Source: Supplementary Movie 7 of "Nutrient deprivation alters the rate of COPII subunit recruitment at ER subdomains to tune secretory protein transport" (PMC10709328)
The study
The authors use genome-edited human RPE1 cells (immortalised retinal pigment epithelium) and live imaging to study the COPII coat, which packages newly made secretory proteins at the ER, and cargo transport when nutrients are present or absent.

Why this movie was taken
It is one of a set comparing transport of a model cargo with nutrients, after 2 h without them, and after 24 h without them. This is the 24 h condition: control (not genome-edited) RPE1 cells kept in Earle's Balanced Salt Solution. The single grey channel is ss-DsRed, a red fluorescent cargo that is held as aggregates in the ER until a small molecule (SLF) dissolves them and lets it leave. Live confocal imaging; the view is of the perinuclear region, where the paper places the Golgi from separate GM130 staining. No Golgi marker is shown here. Printed clock 3 to 30 min, probably time after SLF addition, with frames apparently about 3 min apart. Scale bar 10 µm.

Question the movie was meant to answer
After 24 h without nutrients, how does the distribution of the released cargo change over time, if at all?

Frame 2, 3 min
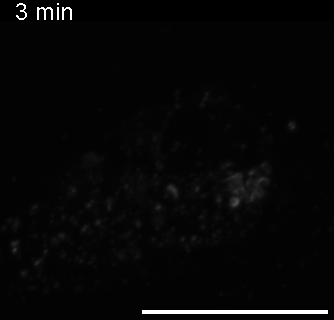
The starved RPE1 cell has begun exporting its secretory cargo. At 0 min ss-DsRed filled a patchy, net-like ER beside the nucleus and faintly outlined the nuclear rim, with few puncta and nothing at the juxtanuclear site that is bright now. By 3 min the ER haze has thinned, puncta in the cytoplasm have risen about fourfold, and a folded patch has appeared beside the nucleus.

ss-DsRed enters the ER lumen through its signal sequence and stays as aggregates too large to export until SLF dissolves them; the smooth haze at 0 min means these were finely dispersed or already dissolving. Freed soluble cargo normally gathers at ER exit sites, where Sar1 and the COPII layers, Sec23/Sec24 inside and Sec13/Sec31 outside, shape carriers from the ER. It then passes through the ER-Golgi intermediate compartment to the Golgi and the cell surface. The test is whether this works after 24 h without amino acids and serum, when cells generally restrain mTORC1 and protein synthesis and raise autophagy.

Because most puncta are new, they are more likely exit sites and pre-Golgi carriers than undissolved aggregates, though a few were present before and could be lysosomes or aggregates. The patch's ribbon-like folds suggest Golgi, and its absence at 0 min argues for rapid arrival rather than earlier leakage; no Golgi marker confirms it.

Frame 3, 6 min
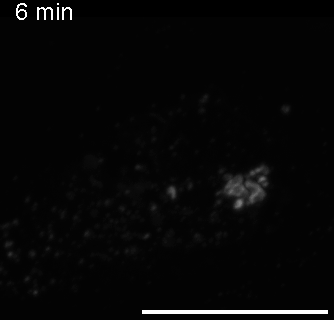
The starved cell is delivering cargo to its Golgi. Over these 3 min, ss-DsRed roughly doubles in the juxtanuclear patch, filling folded, ribbon-like elements that were faint before. The diffuse ER haze between puncta thins by about a quarter, while the puncta themselves change little in number or brightness. This fits steady flow: freed cargo drains from the ER lumen into exit sites and COPII-dependent carriers, which hold roughly constant because they fill about as fast as they pass cargo on. It strengthens the Golgi reading of the patch and suggests that 24 h without nutrients has not shut down export.

The patch also looks sharper, so a small focus shift could contribute, but the puncta stay equally sharp and the rise spans most of the patch, so this is unlikely to be the whole explanation. Individual carriers cannot be followed at 3 min intervals. Most puncta are probably exit sites or pre-Golgi carriers, with some lysosomes or residual aggregates possible. The bright body beside the patch gains too, and could be a Golgi element or a separate cargo-filled compartment.

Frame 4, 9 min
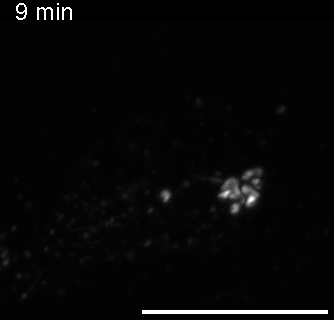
The starved cell keeps loading its Golgi, and cargo is now concentrating within parts of it. Since 6 min the juxtanuclear elements have gained almost half again while the ER haze and the number of puncta around them have both fallen by about a quarter, so transfer from ER to Golgi probably continues. The gain is uneven: two elements develop intense foci, and the folded ribbons become more compact, with clearer gaps between them. The foci could be cargo-rich cisternal regions, newly fused carriers, or stacks turned edge-on.

The separate body a few micrometres away also brightens and rounds up. An undissolved aggregate should lose cargo, so this is more likely an outlying Golgi element or a pre-Golgi intermediate receiving it. The small body beside the patch gains only modestly.

A faint, thin process about 2 µm long now extends from the patch. It may be a membrane tubule or an elongated carrier, but one frame cannot tell whether it is arriving or leaving. A fainter, longer track runs among the puncta far from the Golgi and could likewise be a pre-Golgi tubule or the smeared path of a carrier. Secretion beyond the Golgi is not yet shown.

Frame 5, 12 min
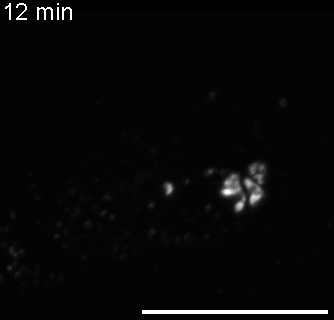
The starved cell's Golgi is still gaining cargo, now more by filling and reshaping its elements than by forming new foci. The small body below the patch, which lagged at 9 min, has brightened and now joins the neighbouring element through a thin bridge. This favours a connected Golgi element over a separate compartment, although touching membranes could look the same. One intense focus strengthens while the other spreads along its ribbon, so cargo is probably redistributing within the cisternae or the stacks are turning. The upper elements now form a rounded, lobed cluster.

The thin process is gone, and a compact punctum with a faint tail lies along its former path. The tubule may have broken up or retracted, or a different carrier may have arrived; 3 min sampling cannot tell.

The outlying body stays bright and becomes crescent-shaped. Cytoplasmic puncta are faint but persist, so some cargo remains outside the Golgi, and clear post-Golgi exit is not yet evident.

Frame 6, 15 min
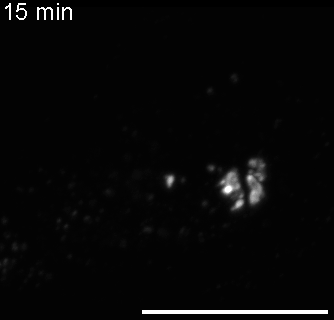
The starved cell's Golgi still gains cargo, but filling is slowing: its signal rises by roughly a tenth, after about a quarter in the previous interval. The ER haze and cytoplasmic puncta are now fainter than at any time since release, so the supply from the ER is probably running down.

Cargo is also being redistributed. One focus has condensed from a streak into an intense, round body about 0.5 µm across, while the neighbouring ribbon has lost its sharp focus and become more even. Cargo may be pooling in a swollen cisternal rim or trans-Golgi domain, though a cargo-filled endolysosome lying against the Golgi, or a streak turned toward the viewer, could look the same.

The upper lobed cluster now abuts the ribbon below it, consistent with stacks moving together, but fusion cannot be judged. The small lower body draws out into a point, and its bridge is reduced to dim fragments, so the connection I favoured at 12 min is less certain.

The compact punctum beside the Golgi rounds up but barely moves, so it may be tethered or paused. Departure from the Golgi is still not evident.

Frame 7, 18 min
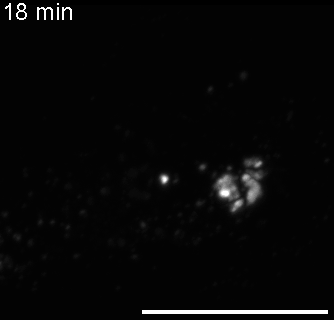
The starved cell's Golgi has reached a plateau: its total cargo is unchanged since 15 min while its elements keep rearranging. The fall in cytoplasmic puncta has stopped and slightly reversed, most visibly close to the Golgi. Cargo may therefore be starting to leave about as fast as it arrives, although a small focus change or late ER-derived carriers could also add puncta.

The upper cluster now appears as two bands with a dark gap between them. Only the lower band still abuts the ribbon, so the coming together I suggested at 15 min was at most partial. The ribbon curves toward the neighbouring element, which has become broader and rounder, and the small lower body has lost its bridge fragments. Stacks shifting or turning, or thin links emptying of cargo, could explain this.

The intense focus persists at about the same size, making a momentary edge-on view less likely; a cargo-rich Golgi domain or an adjacent endolysosome both remain possible. The outlying body contracts from a wedge into a brighter, round form with slightly more cargo in all.

The punctum beside the Golgi shifts slightly outward, but nearby structures drift the same way. Export from the Golgi is not yet demonstrated.

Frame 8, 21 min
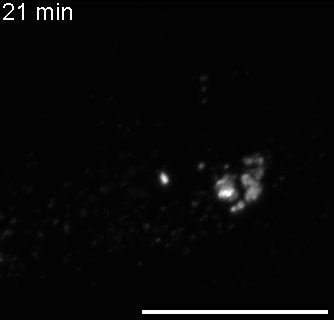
The starved cell's Golgi keeps most of its cargo but may be starting to lose some: its total slips by about 5% while puncta in the cytoplasm increase by about a third, most visibly below it. Post-Golgi carriers would explain both, but the Golgi loss is small, and late ER-derived carriers or a slight focus change could add puncta.

The intense focus has spread from a compact oval into a broader, uneven band within its element, now about 0.7 µm long. A cargo-rich cisternal region that is reshaping or turning would do this more readily than a separate endolysosome, so the Golgi reading gains some support. The neighbouring ribbon shortens into two broad lobes, and the small lower body pinches into two beads close to the ribbon's end, though budding is not shown. The upper bands lose their brightest spot and now nearly meet along one side.

Three faint puncta lie in a row several micrometres from the Golgi, where two differently placed puncta were seen at 18 min. They may be carriers sharing a microtubule, or one moving carrier caught repeatedly if several planes were combined; their direction is unknown.

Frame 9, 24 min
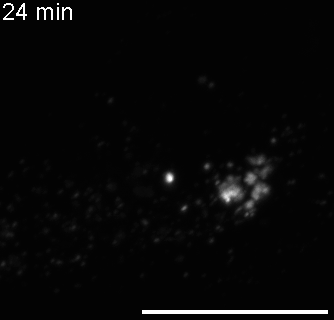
The starved cell's Golgi is now probably releasing cargo. Over these 3 min its elements dim and their intense regions fade, while ss-DsRed puncta become more numerous around them. The broad band in the largest element becomes weaker and patchier, the two-lobed ribbon separates into distinct pieces, and the small lower body is replaced by a rounded piece with fine beads and a short streak. Faint linear elements also lie beside the Golgi, and a new elongated punctum appears a few micrometres away. Together these fit trans-Golgi membranes forming tubules and carriers that take cargo outward along microtubules, although no carrier is seen detaching.

Bleaching or defocus could dim the Golgi, but neither readily explains the extra puncta, and the outlying body stays bright as it rounds up. Its retention of cargo while the Golgi loses signal weakens my earlier view of it as an outlying Golgi element; an endolysosome or other storage compartment is now as plausible. Fusion with the plasma membrane is not shown.

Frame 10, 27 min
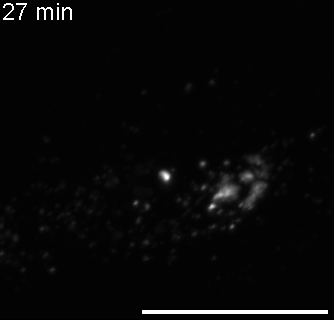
The starved cell appears to be sending more cargo out of its Golgi. The juxtanuclear elements together lose about another tenth of their signal. Puncta are no more numerous overall than at 24 min, but more of them now lie right at the Golgi's edge, especially just below it. A steady population beside a shrinking store fits carriers forming about as fast as they move off or deliver their cargo, which supports the release suggested at 24 min. The largest element shrinks from a broad mass to a wedge, and a bright punctum now sits just beyond its tapered end. This is what a trans-Golgi domain drawing out and shedding a carrier would look like, though the separation itself falls between frames. A faint line about 2 µm long also runs outward from the Golgi, probably a tubule or the smeared path of a carrier on a microtubule.

Another punctum lies nearly 3 µm beyond the upper elements; it could be the nearer one seen at 24 min, moved outward. The lower pieces now form one smooth band, so their separation at 24 min was not lasting fragmentation. The outlying body stays bright and elongates, again behaving unlike the Golgi. Late ER-derived carriers could contribute some puncta, and arrival at the cell surface remains unseen.

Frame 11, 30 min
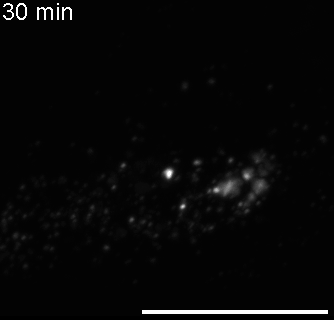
The starved cell's Golgi loses cargo faster now than at any earlier step, dropping by about a quarter in 3 min to a little over half its peak, while puncta brighten and multiply through the cytoplasm, including far from the Golgi. These puncta stay sharp, so lost focus does not explain the dimming; net transfer into carriers that spread outward does.

Some of the loss may run through narrow, beaded extensions. The largest element grows more diffuse, and its tapered end carries a bright focus and a small bead, with a faint, broken trail running outward. A bright punctum with a faint tail sits about 2 µm away, near the outer end of the line seen at 27 min. It may be the carrier then beside the tip, moved about 1.5 µm along a microtubule, but that punctum could equally have rejoined the tip as the new focus, with a different carrier arriving from elsewhere. The lower band breaks into a rounded head and a beaded tail, as expected of a thinning, tubulating cisterna, though such breaks have reversed before. The outlying body stays bright.

Across the movie, ER emptying, Golgi filling and then partial Golgi emptying indicate that ER export still works after 24 h of starvation. Arrival at the cell surface is not shown.

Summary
Ss-DsRed waits in the ER as aggregates until SLF dissolves them. Freed cargo normally leaves in COPII-dependent carriers, crosses the Golgi and travels on to the cell surface. In this RPE1 cell, starved for 24 h, cargo at 0 min filled a hazy, net-like ER with few puncta and no juxtanuclear patch. By 3 min puncta, probably exit sites and pre-Golgi carriers, had risen about fourfold and a folded patch, probably the Golgi, had appeared. The patch reached half its peak by 6 min and filled until 15 min as ER haze and, later, puncta faded. It held a plateau from 15 to 18 min while an intense focus formed, then spread by 21 min. Puncta began to increase again from 18 min as the Golgi stopped gaining. The Golgi then emptied, clearly from 24 min and fastest at the end, reaching a little over half its peak by 30 min as puncta spread through the cytoplasm. This probably reflects carriers forming at the trans-Golgi, though no detachment or fusion with the plasma membrane was seen.

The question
The released cargo does change its distribution: from ER haze (0 min), through puncta (3 min), into the juxtanuclear elements (15 to 18 min), then partly out into puncta (24 to 30 min). ER export and Golgi delivery therefore still work after 24 h without nutrients, and Golgi exit probably does too. The late puncta stay sharp and gain signal as the Golgi dims, so bleaching or defocus is a poor explanation. In the companion movies, a fed cell follows nearly the same timetable: its Golgi fills mostly by 12 min and has lost over half its signal by 30 min. A cell starved for 2 h keeps ER haze longer and its Golgi is still gaining at 30 min. So the 24 h cell behaves more like the fed one. Each movie shows one cell, without Golgi or COPII markers here, so the rates need many cells.

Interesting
First, 2 h of starvation looks slower than 24 h. In HeLa cells, 2 h in Earle's solution also held cargo at ER exit sites, and ULK1 phosphorylation of Sec23A weakened its binding to Sec31A (PMC5424413). Export may be restrained early and recover as the cell adapts, perhaps using nutrients recycled by autophagy. A time course of Sec23A phosphorylation and export, with autophagy blocked, would test this guess.

Second, the outlying body gained cargo until about 27 min and stayed bright while the Golgi dimmed. The retention is clear but the body's identity is not: it could be an endolysosome taking up cargo or a detached Golgi element that exports poorly. LAMP1, LC3 and GM130 labelling, with lysosomal inhibition, would separate these.

Third, the Golgi elements were divided by dark gaps and held unequal cargo, whereas the fed cell's Golgi looked like a more continuous ribbon and the 2 h cell's formed rounded bodies. Starvation may loosen links between stacks, but cells vary and I have low confidence in this. Photobleaching recovery between elements, with cis- and trans-Golgi markers, would test it.

